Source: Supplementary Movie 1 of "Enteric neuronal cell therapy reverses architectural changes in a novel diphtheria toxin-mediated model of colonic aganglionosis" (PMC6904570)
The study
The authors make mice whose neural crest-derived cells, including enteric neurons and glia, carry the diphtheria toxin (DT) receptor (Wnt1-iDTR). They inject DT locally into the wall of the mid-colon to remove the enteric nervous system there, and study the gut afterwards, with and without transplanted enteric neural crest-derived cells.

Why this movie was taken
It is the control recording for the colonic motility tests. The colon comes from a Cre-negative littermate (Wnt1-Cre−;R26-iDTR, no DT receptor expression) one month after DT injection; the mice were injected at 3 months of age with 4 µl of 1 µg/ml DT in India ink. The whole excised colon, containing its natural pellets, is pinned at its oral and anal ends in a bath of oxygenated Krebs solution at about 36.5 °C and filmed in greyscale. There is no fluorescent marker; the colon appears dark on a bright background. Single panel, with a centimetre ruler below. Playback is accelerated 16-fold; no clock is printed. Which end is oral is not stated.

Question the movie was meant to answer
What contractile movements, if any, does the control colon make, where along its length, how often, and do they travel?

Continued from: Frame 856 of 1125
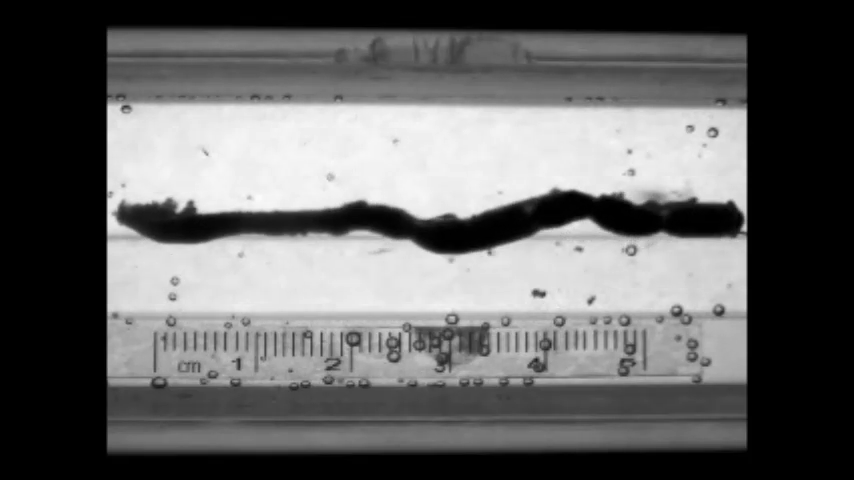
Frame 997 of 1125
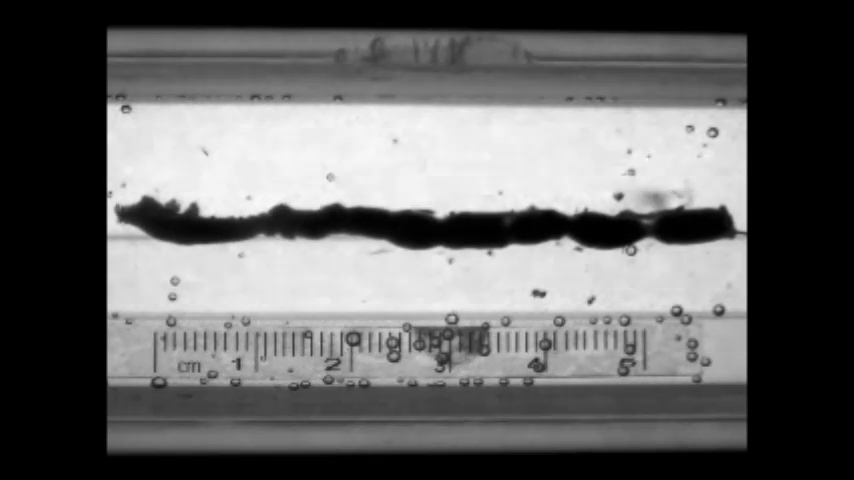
The colon gives back its forward gain, refills, and then starts a fourth circular contraction. The arch near 4.1 cm first flattens by about 2 mm, with two brief rebounds and little lasting movement along the lumen. From about frame 925 the middle pellets slip about 2 mm toward the 0 cm end in two phases, the last gap reopens onto thin wall, and the emptied stretch near 2.6 cm refills from about 2.2 to 3.7 mm. Residual circular tone has probably relaxed there, allowing backflow.

The wall near 1 cm then swells from 2.2 to 2.6 mm and, near frames 971–977, pinches between 0.6 and 1 cm, down to about 1.7 mm. By the end the ring has moved to about 1.2 cm with a small new bulge just ahead, near 1.3 cm. Local filling immediately before the pinch has now occurred four times, so stretch may prime the myenteric circuit, though a fixed cycle that includes relaxation would give the same order.

The middle pellets again twitch about 1 mm toward the 5 cm end as the pinch forms. This start comes about 270 frames after the third, close to the earlier spacing, and favours a recurring pattern that involves both halves of the colon.

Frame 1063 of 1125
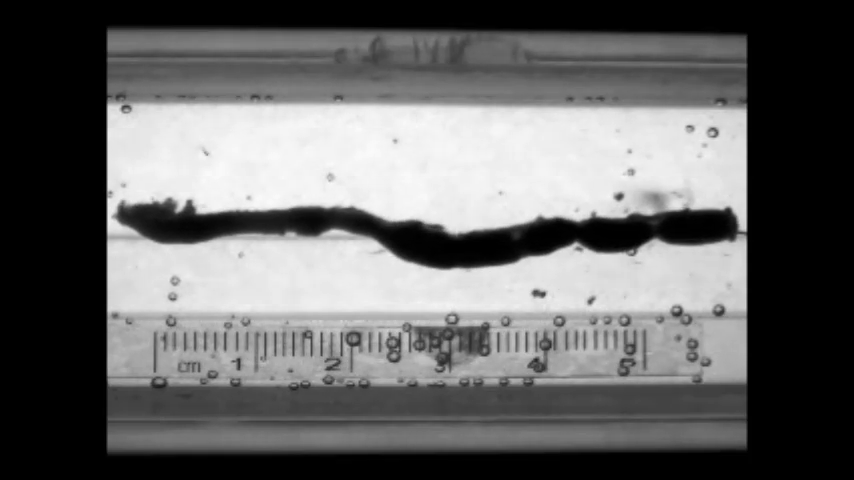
The colon's fourth circular contraction carries on toward the 5 cm end in two pushes. The ring first creeps from 1.2 cm with a small bulge ahead. Near frames 1005–1013, circular muscle also closes the wall between about 1.7 and 2.1 cm, ahead of that bulge, from 2.8 to 2.1 mm. This traps a small plug of contents near 1.6 cm, which stays behind, and drives the rest into a shoulder near 2.3–2.5 cm. Activity therefore leapfrogs a stretch of wall, as it did during the first event; neural excitation running ahead could do this, or a second muscle focus.

The front then waits near 2.1 cm and, from about frame 1045, advances again to 2.4 cm. The pellet column bows by about 1.5 mm near 3 cm in the first push and sags a little further in the second, so here bowing does follow the circular push. Pellets from 3 to 5 cm end about 1 mm further on, with brief twitches near frames 1013 and 1047, but none is expelled.

Four starts spaced roughly 270–290 frames apart favour a recurring, probably stretch-primed myenteric pattern, with packed pellets likely limiting its reach. A muscle pacemaker remains possible, and the 0 cm end is more likely oral, still unproven.

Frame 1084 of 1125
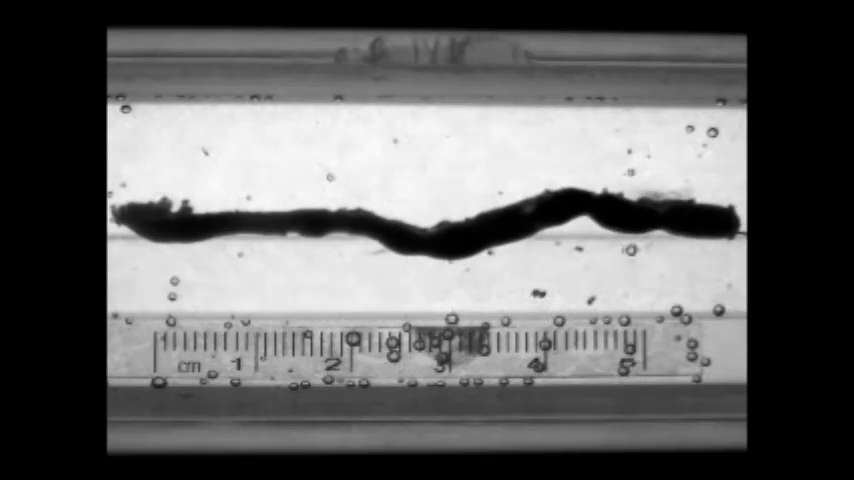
The colon empties the last of the stretch that its fourth ring was pushing on, and its pellet chain folds and moves toward the 5 cm end. The wall near 2.6–2.8 cm narrows from almost 4 to about 2.7 mm as its contents pass beyond 3 cm, so the push reaches further than 2.4 cm, while the wall from 1 to 2 cm simply stays narrow. No fresh ring starts.

The arch near 4.2 cm rises by about 2 mm, sinks back by less than 1 mm, then rises again, about 3 mm in all. The bow near 3 cm lifts, sags back, then lifts again. The pellets around 4 cm gain about 1.5 mm, mostly in the second half, the last gap narrows, and the pinned end moves out by under 0.5 mm. The path between the pins grows by almost 1 mm, so net longitudinal shortening cannot explain the fold; contents crowded into this half probably buckle it, with brief local longitudinal contractions perhaps adding the jerks.

This step resembles the one at frame 856, which also followed a ring reaching the pellets. Circular push and distal folding may thus belong to one sequence, perhaps coordinated by myenteric neurons, but the silhouette shows only their order. Nothing is expelled.

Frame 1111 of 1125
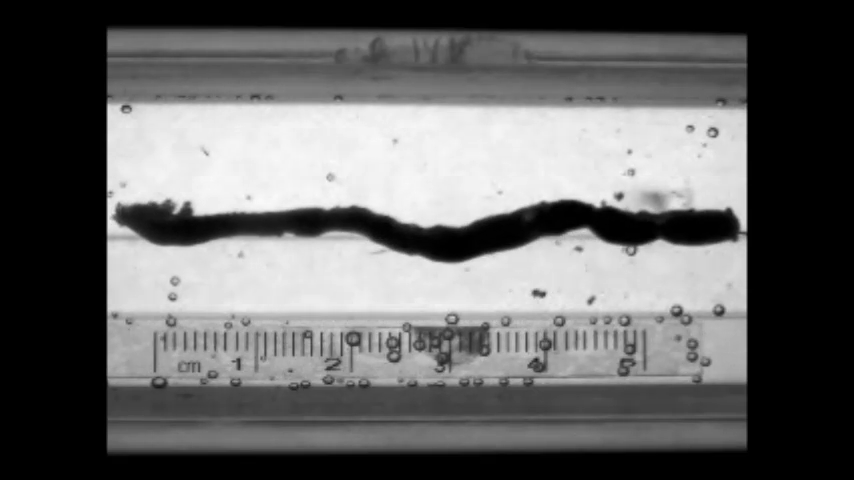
The colon lowers the arch it had just raised, and its contents gain no net ground. Most of the drop, a little over 1 mm near 4.2 cm, comes in the first third of the interval. As it sinks, the joint between the pellets slips almost 1 mm toward the 0 cm end, then creeps back while the arch stays low and wavers slightly, and the bow near 3 cm deepens and partly recovers. The pinned 5 cm end barely moves. Longitudinal muscle there probably relaxed, then shortened weakly again, though elastic unfolding followed by small pressure shifts is possible.

The wall from 1 to 2 cm stays narrow without a moving pinch, so no fifth ring has begun, as expected so soon after the fourth if the earlier spacing holds.

The fringe and a dark speck beside the last pellets stay fixed while the wall sinks away from them, so they are probably loose material in the bath, not part of the wall.

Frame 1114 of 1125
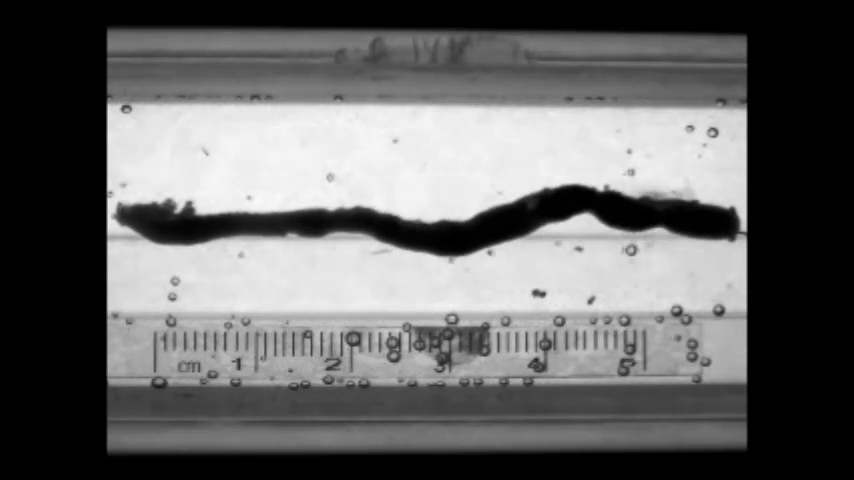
The colon snaps its arched half back up in one abrupt jerk and then holds it there, with no circular contraction driving it. The arch near 4.2 cm rises by about 1.5 mm within a single frame step, regaining the height just lost. The bow near 3 cm lifts by about 0.6 mm, and the last pellet tilts about the pinned end.

Contents near 3.9 cm gain only about 0.5 mm toward the 5 cm end, while the joints beyond and the pin stay put, so this is mostly pivoting. Smooth muscle usually shortens more gradually, even allowing for 16-fold playback. A small change in longitudinal tone therefore probably tips the pinned pellet chain between two stable shapes, though a fast local contraction or a disturbance of the bath is possible.

The wall from 1 to 2 cm stays narrow and quiet, so no fifth ring has begun. The rising wall covers the stationary fringe and speck, supporting their reading as loose material.

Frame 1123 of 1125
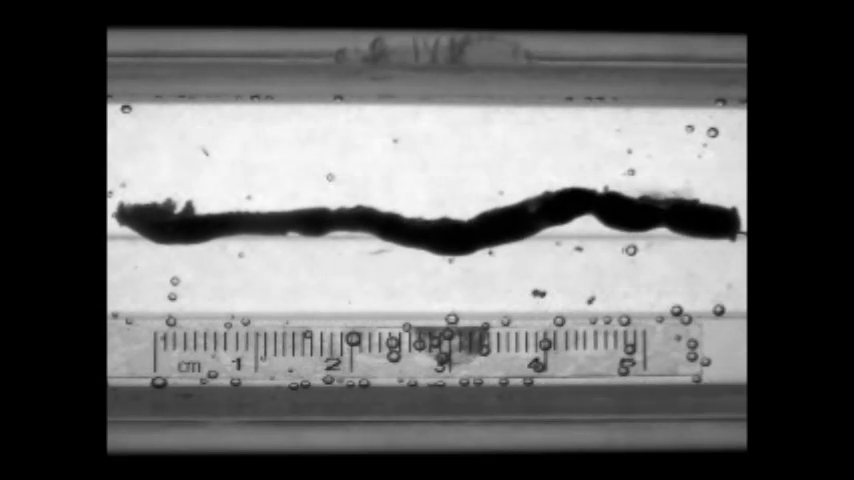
The colon holds its newly folded shape, and no circular contraction starts before the recording ends. The arch near 4.2 cm rises slightly further, then sags by about 0.5 mm near the end, while the joints between pellets and the pinned end stay put. Holding after the jerk fits a pinned chain resting in one of two stable shapes, but steady longitudinal tone would look the same. The narrow wall near 1.8 cm, beside the small plug left by the fourth ring, does not move and is not a fifth ring, which the earlier spacing would not predict yet.

Across the movie, this control colon made four circular contractions, roughly 270–290 frames apart. Each began between 0.6 and 1 cm after that wall had swollen slightly, ran toward the 5 cm end for about 1.1–1.5 cm, and pushed contents into the packed pellets without expelling any. After each, the pellet-filled half bowed, folded and shifted a few millimetres. The repeated site, direction and sequence fit a working myenteric circuit, but this recording alone cannot separate neural from muscle pacing or prove which end is oral.

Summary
The colon moves its contents with two muscle layers: circular muscle narrows the lumen and longitudinal muscle shortens the wall. In mouse colon generally, myenteric neurons coordinate both, while interstitial cells of Cajal help pace the muscle. The movie shows only the outline, so these cells are inferred.

After early shifts of the pellet chain (frames 1–16), the colon made four circular contractions, starting near frames 121–125, 411–421, 703–707 and 971–977. Each time the wall near 1 cm swelled slightly, pinched between 0.6 and 1 cm, and sent a ring toward the 5 cm end with contents gathered ahead. The first paused near 1.7 cm and was renewed to about 2 cm (frames 223–257). The second reached about 2.2 cm (frame 525). The third passed 2.2 cm (frame 790), and the emptied stretch then lengthened to about 2.6 cm (frame 856). The fourth paused at 2.1 cm, then went on to 2.4 cm (frame 1063).

After each ring, the pellet-filled half bowed, folded and shifted toward the 5 cm end (frames 271, 574–586, 835–856, 1084), then slipped back after the first three. The path between the pins lengthened by up to 1–2 mm as it folded, so buckling under a push fits better than net longitudinal shortening. The colon expelled no pellet.

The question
The movie answers this largely. The control colon makes recurrent circular contractions that start between 0.6 and 1 cm and travel about 1.1–1.5 cm toward the 5 cm end. Starts are 270–295 frames apart. If the file plays at 25 frames per second, which is not stated, that is about 3 minutes of real time, and the fronts move at roughly 0.2–0.4 mm/s.

In other pellet-loaded mouse colons, contractions came about 1.9 times per minute at 2.2 mm/s, usually ran the whole length over fixed pellets, and seldom moved them far (PMC4021129). Here no ring visibly crosses the pellet-filled half, although a contraction gripping solid pellets could be missed in the outline. The 0 cm end is probably oral, since such contractions generally start proximally. Neural origin remains unproven, and one control cannot define normal motility. The companion recording from a DT-injected Wnt1-iDTR colon also shows rings that travel part of the way from one end, so such rings alone do not mark an intact mid-colon.

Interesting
As each ring starts, the distant pellets twitch about 1 mm toward the 5 cm end and return (frames 129, 417, 705, 977). A neural signal may reach the whole colon almost at once, or the pinch may tug the wall. I am fairly sure of the timing, since other twitches are not tied to ring onsets, and unsure of the cause. Cutting the wall between the halves, or blocking nerves locally in the middle, while tracking surface markers would test it.

Rings slow or pause where the packed pellets begin. Packed pellets may resist transport, or local excitation may end there. The first and fourth rings restart after a pause and close wall ahead of trapped contents, which argues against a simple fixed limit. Filming the same colon with fewer pellets, while measuring pressure and muscle calcium, would separate these.

The starting region swells just before every ring. Stretch may prime the myenteric circuit, or filling may simply follow relaxation within a fixed cycle. The narrow wall left behind each front resembles long-distance contractions that tetrodotoxin or hexamethonium abolish in other colons (PMC7040375). Controlled distension near 1 cm, with and without tetrodotoxin to block nerve action potentials, would test both.

